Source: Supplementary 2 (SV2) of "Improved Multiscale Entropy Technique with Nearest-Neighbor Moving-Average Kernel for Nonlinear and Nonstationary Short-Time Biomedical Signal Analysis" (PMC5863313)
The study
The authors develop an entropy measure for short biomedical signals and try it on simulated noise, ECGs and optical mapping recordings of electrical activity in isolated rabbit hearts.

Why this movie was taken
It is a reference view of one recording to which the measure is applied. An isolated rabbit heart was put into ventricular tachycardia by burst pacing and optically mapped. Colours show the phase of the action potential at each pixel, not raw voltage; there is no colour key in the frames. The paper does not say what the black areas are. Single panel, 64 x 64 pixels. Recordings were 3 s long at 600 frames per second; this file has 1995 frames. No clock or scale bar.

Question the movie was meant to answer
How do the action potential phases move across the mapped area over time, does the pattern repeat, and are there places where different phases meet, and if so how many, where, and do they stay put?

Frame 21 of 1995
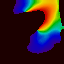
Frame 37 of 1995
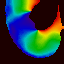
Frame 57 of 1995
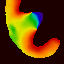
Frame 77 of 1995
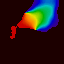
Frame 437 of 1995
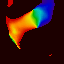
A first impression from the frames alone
The early rim timing reaches several pixels into the lower-arm muscle as a bowed activation front. Seen: in the first laps the kymograph bands lean so that muscle nearer the rim is excited later. In about three or four laps around frames 384 to 651 the bands bow instead: delay grows toward the rim, peaks before the end of the line, then reverses so the outermost sampled muscle is earlier again. Later bands are nearly straight. The sampled line seems to stop a few pixels short of the rim, so the effect is not limited to edge pixels. Inference: a second front may enter from the rim (unmapped or deeper muscle) and collide with the lower arm. This weakens my earlier preference for a pure edge effect. Spatial smoothing of a bad edge signal could still carry it inward.

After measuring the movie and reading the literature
Bowed band is probably a smeared rim artefact
In a spinning-wave recording from a rabbit heart, timing near the lower edge of the picture bends for a few beats, and the pattern fits an unreliable edge signal blended several pixels inward better than a second electrical wave entering from the edge.

The movie shows two pivots in a rabbit heart, the lower arm sweeping past the bottom rim every 18.5 kept frames. The first reader saw the arm's timing bow around frames 384-651 and suggested a second front entering from the rim. The decisive test, raw voltage at the rim, cannot be run: movie and figures give no rim trace.

The bow is real. I turned colours into phase and timed the green crossing at every pixel in every lap. In 4 of 4 laps in the window the delay rises slightly, turns 7-8 pixels from the edge, and reverses until the rim leads by 2.8 to 5.3 kept frames. The reader was right that it is not confined to edge pixels. But it is not special to those laps: the rim is clearly early in 11 of 27 laps, clearly late in 8 and neither in 8, while muscle nine to ten pixels in keeps time to a third of a frame.

A wave invading from the rim can make the arm early but not late. Early and late laps fade inward in broadly the same way. I compared a fixed blend of rim and interior timing with a collision of two waves, predicting held-out laps. The blend won in 24 of 24 columns in this movie and 24 of 24 in the single-rotor movie, and the test recovered the right answer in 160 of 160 simulated runs. The columns are neighbours, so these are two recordings, not 48 tests. Using early laps only, the blend still won in 23 and 20 of 24 columns, but narrowly, and in the second movie it is close to a tie. The depth of the turn does not follow how early the rim is, and rim phase advances unevenly.

In the second movie, with a different wave path, the same stretch of rim again goes early (4 of 25 laps) or late (6 of 25), though 15 laps show neither. The paper's entropy maps draw an odd thin rim in both recordings, and its text does not discuss it.

What is shown: rim timing that wanders, blended inward. What is inferred: that the rim signal is faulty, through motion, tangential view, weak dye or drift, and that smoothing or scatter spreads it. Real deep activity showing through by scatter would also blend, and remains open. Further points against me: the rim drifts smoothly over laps 5-9, smoothing is not stated, and the front would be very slow only in laps 6-8.

The nearest opened paper describes baseline distortion from motion and uneven light, not this strip. Little is new. Roughly six pixels inside the mask should be treated with caution in these two recordings.

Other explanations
1. A second wave enters from the unseen side or deeper muscle and collides with the lower arm (first reader). About 9%. For: smooth drift over laps 5-9; in early laps the collision fit is nearly as good as the blend (0.64 v 0.73 SV2; 0.266 v 0.273 SV1). Against: loses in 24/24 columns over all laps; cannot make 8/27 laps late; turning depth unrelated to lead; rim arc at file frames 449-457 stays a strip about 3 px thick; timing gradient 5-7 times the arm's in laps 6-8, though only 2.9 times in lap 9.
2. Real timing from deeper or far-side muscle blended in at the rim by light scatter. About 8%. For: gives a fixed blend; would allow early and late laps. Against: needs the hidden muscle to shift by several kept frames between consecutive laps (late in 25, early in 26) while muscle 9-10 px in varies by SD 0.33. Not excluded without raw traces.
3. Injured or poorly coupled rim tissue with variable conduction. About 4%. For: late laps; same site in SV1. Against: no source for early laps.
4. Playback, splice or colour-coding error. About 1%. Against: all kept frames distinct, interior regular.

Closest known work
Nearest: PMC10952556 (opened passages), a review: contraction moves a pixel onto tissue of different brightness, distorting baseline and repolarisation; uneven illumination and dye add to it. Same: a way for a bad local signal to shift phase. Differs: no rim phase strip, and the upstroke is said to be largely spared. Left as new: only the measured lap-by-lap rim swing in these two recordings, a detail of a known kind of artefact.
PMC8718715 (opened): noisy optical phase maps are smoothed over small kernels; one model gave false singularities mainly at medium boundaries. Differs: neural-network error.
PMC13705599 (opened): boundaries as phase defects; optical signals contain considerable drift. Differs: phase-index topology.
PMC9901579 (opened): 3x3 averaging and masking; origins at the mask periphery classed apart from breakthrough. Differs: sheep wedges.
PMC6224482 (opened): motion-tracking errors within about 5 px of image boundaries; synthetic data, not phase timing.
PMC7264405 (opened): rabbit hearts with and without blebbistatin; no rim strip in the passages read.
PMC4400155, PMC4164003 (not opened; abstracts): scattering distorts optical upstrokes.

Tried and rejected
Repeated or spliced frames: rejected. A rim rhythm at a different rate: most bottom-rim pixels have the same 27 crossings, a few 26-29; parts of the left rim have fewer (about 24-26 on the map), so no consistent second rate. Pure green-crossing error: other phase levels shift too, but unequally in early laps, e.g. row 57 lap 6 from -3.1 to -5.4. Plain pixel noise: rejected, timing along the rim is fairly smooth (median second difference 0.24 at row 57, 0.06 at row 45). 'Front 5-7 times slower than the arm' as a general argument: narrowed to laps 6-8 after counting every lap. Collision model: worse over all laps, close in early laps. Search for edge-processing guidance returned nothing useful.

